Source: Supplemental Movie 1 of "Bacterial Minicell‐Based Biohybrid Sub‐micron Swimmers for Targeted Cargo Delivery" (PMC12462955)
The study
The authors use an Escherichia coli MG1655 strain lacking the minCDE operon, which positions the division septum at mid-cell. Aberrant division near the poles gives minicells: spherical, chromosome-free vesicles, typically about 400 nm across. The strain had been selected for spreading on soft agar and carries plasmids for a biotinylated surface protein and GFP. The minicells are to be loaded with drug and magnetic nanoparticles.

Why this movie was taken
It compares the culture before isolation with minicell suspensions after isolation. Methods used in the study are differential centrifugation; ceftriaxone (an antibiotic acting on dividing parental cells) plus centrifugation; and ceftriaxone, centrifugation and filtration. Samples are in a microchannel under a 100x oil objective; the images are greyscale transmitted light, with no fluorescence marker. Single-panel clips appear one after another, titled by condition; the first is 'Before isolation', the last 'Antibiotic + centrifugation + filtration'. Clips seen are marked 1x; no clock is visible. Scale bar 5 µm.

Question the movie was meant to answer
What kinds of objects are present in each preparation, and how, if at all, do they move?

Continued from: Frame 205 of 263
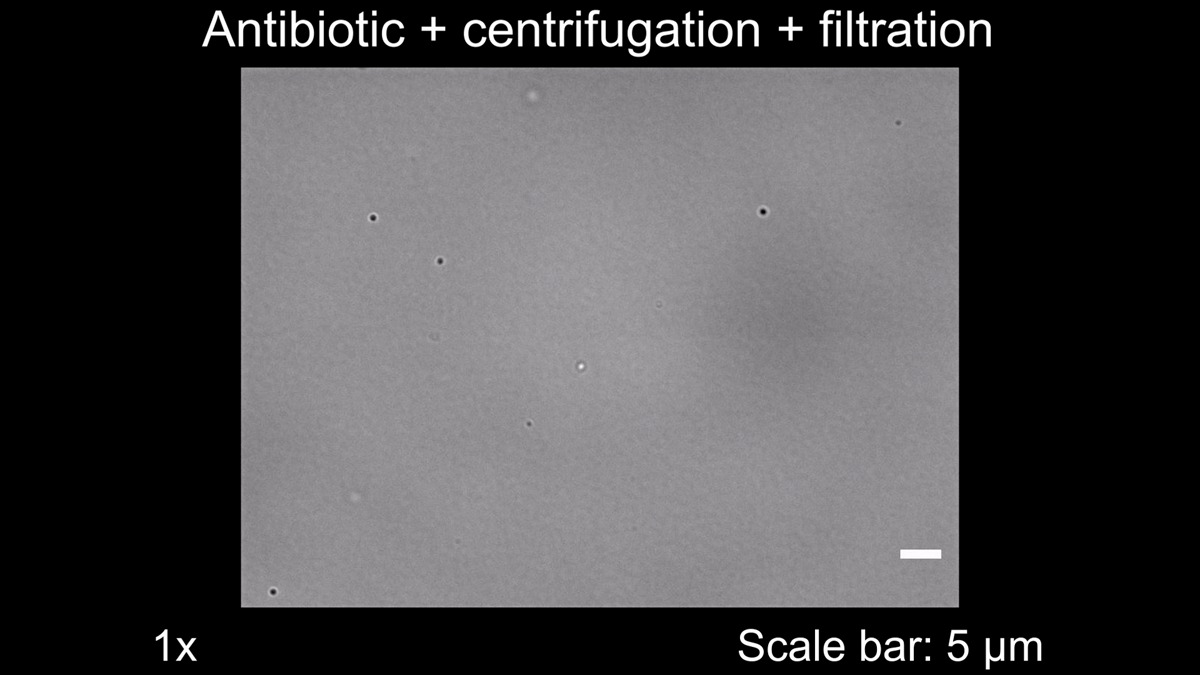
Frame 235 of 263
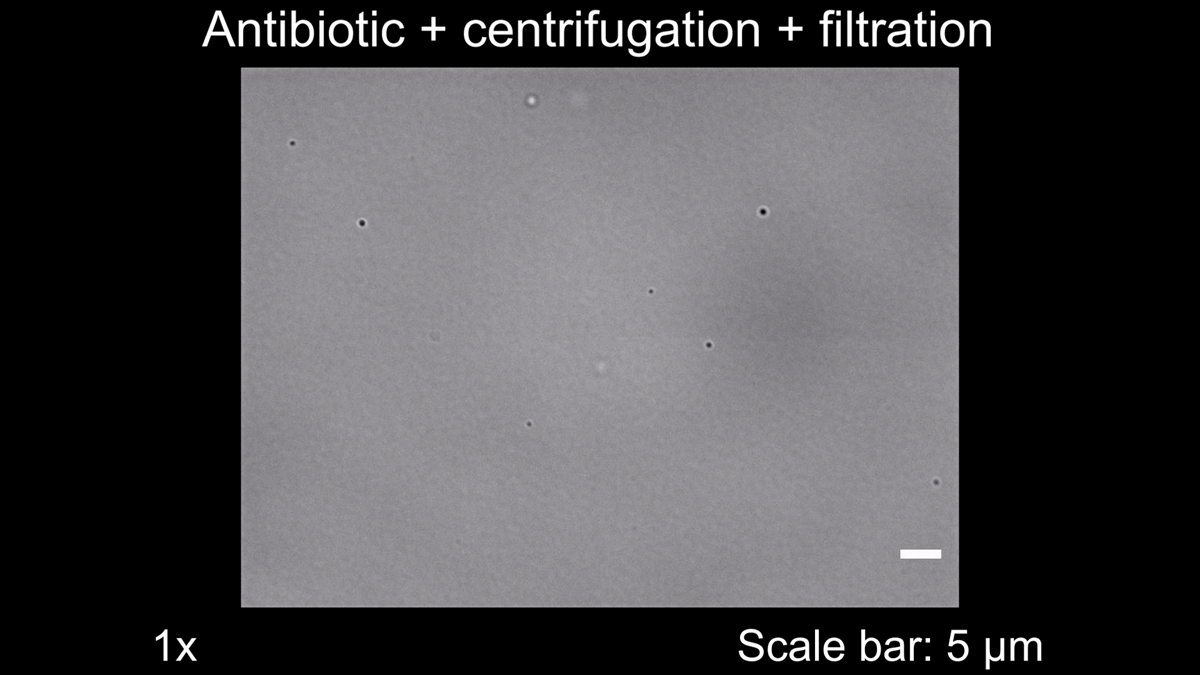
Minicells still swim after filtration, so the pores and handling left flagella and proton motive force working in at least some of them. This argues against wholesale shearing of filaments. One sphere follows a gently curved path for about 46 µm before leaving, a second covers about 37 µm while defocusing, and a third crosses a similar distance. All three head broadly toward the same side, but a small sphere near the corner of the field advances steadily the other way for about 6 µm before leaving. An equally sharp sphere that started about 10 µm from the first wanders only 1–2 µm, as diffusion or loose tethering would give. Shared flow is therefore unlikely.

A fourth long track covers only about 15 µm, steadily, as the sphere comes into focus; fewer flagella or a weaker proton motive force could explain its slower pace. About five other spheres hardly move, so wanderers make up a large part of this sparse population. Sheared flagella are one possibility, but similar non-swimmers were present before filtration. No rod, filament or division appears.

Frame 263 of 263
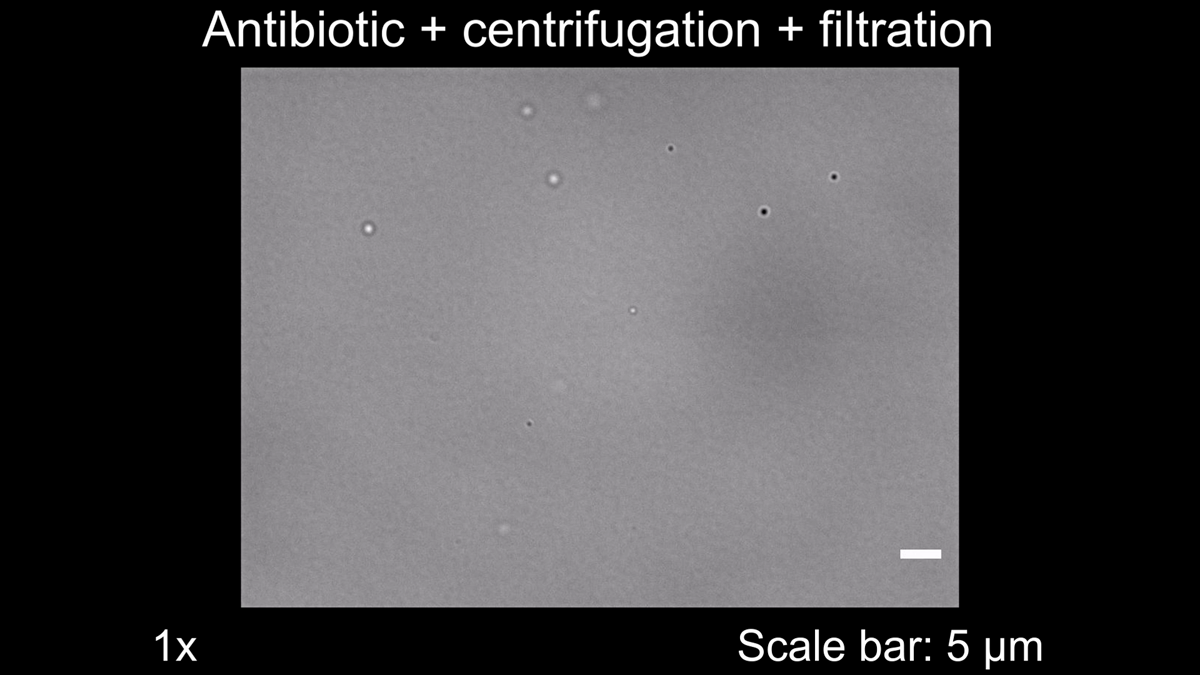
Minicells keep swimming after filtration, and opposed long tracks now strengthen the case against flow. One sphere covers about 40 µm toward one edge of the field, while another covers about 35 µm toward the opposite edge; later, two more enter and swim in this second direction. Opposing tracks on this scale fit neither shared flow nor diffusion, so at least some filtered minicells probably retain flagella and proton motive force. The sphere with the 35 µm track is one followed since the clip began; it has now crossed about 70 µm while broadly keeping its heading, so its propulsion is sustained.

The two long paths bend gently in opposite senses, unlike the shared sense that prevailed in the centrifuged sample. They may lie far from a wall or near opposite walls; uneven flagellar attachment or rotational diffusion could also bend them, and so few tracks cannot decide.

Other spheres lack directed swimming. Two keep their place and contrast, probably adherent, while a central one wanders about 3 µm and flips contrast as it changes depth, as diffusion would give. A faint body drifts nearly 6 µm, perhaps a weak swimmer or just diffusing.

No rod, filament or division appears, but this field cannot prove the suspension free of viable parents.

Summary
Without MinCDE, FtsZ rings can form near the poles and pinch off chromosome-free minicells, while parents that miss mid-cell divisions grow long. No division was seen here, so the movie shows the products of this process, not the process itself. There is no clock, so times are frame numbers.

Before isolation (frames 25–84), rods and filaments up to about 11 µm swam among a few small spheres, at least three of which also ran 10–20 µm or more. A filament caught up with one of them and slid past it; this was an encounter, not budding. After centrifugation (85–144), ceftriaxone plus centrifugation (145–204), and added filtration (205–263), the fields held mostly small round bodies, probably minicells, with no clear swimming rod or filament.

In every purified preparation, some spheres swam in persistent, differently directed tracks, while others only wandered or stayed fixed. Wanderers were rare in the centrifuged field, about a dozen at a time in the antibiotic field, and about half of the sparse filtered field. Some minicells therefore probably inherit flagella and keep enough proton motive force to turn them without a chromosome, and these survive each procedure. The flagella were never resolved.

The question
The movie answers this partly. It is clear on motion: parents and some small spheres swim before isolation (25–84), and a subset of spheres swims after every purification (85–144, 145–204, 205–263). Opposing or crossing tracks exclude shared flow, and their length excludes diffusion; other spheres diffuse or adhere.

It is less clear on identity. Frames 25 and 85 contrast a rod-rich culture with a suspension of small round bodies, but without markers minicells cannot be told from vesicles, rounded remnants or end-on short cells; one large round body before isolation did tilt into a rod. Two elongated bodies remained after centrifugation. Because every purified field lacked obvious rods, the movie cannot rank the methods for purity or exclude rare viable parents. One field per method also cannot rank them for motility.

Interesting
1. Some spheres keep their heading for tens of micrometres (frames 115–144), one for about 70 µm (205–263). Trailing flagella could suppress rotational diffusion. Swimming is fairly certain; this mechanism is probable. Label the flagella, shear them to different lengths, and measure path persistence.

2. Swimmers, slow movers and non-swimmers coexist in each purified preparation, with more wanderers in the antibiotic and filtered fields (frames 115, 204, 235). In related work only about 11% of flagellated Δmin minicells carried more than one flagellum, and purified minicells stayed motile for more than 4 days with glucose (PMC12203475), so uneven flagellar inheritance is likely; energy loss, vesicles from lysed parents, filament shearing or focal depth could add to it. The mixture is clear, its cause is not. Track single minicells carrying flagellar and membrane-potential dyes in replicate fields, add a protonophore, and compare with a motor mutant.

3. In the centrifuged sample most curved paths bend the same way (33 of 39 clearly bending tracks, frames 85–144). The bias is weaker in the antibiotic sample (14 of 21, compatible with chance) and undecided in the few filtered tracks, two of which bend oppositely. Wall drag on swimmers near one surface is the likely cause of the shared bend (as in PMC4438609); off-centre flagella or tumble-like motor switching could explain the rest, including one sharp turn (frame 204). Use three-dimensional tracking at known wall distances, and compare with a smooth-swimming *cheY* mutant.

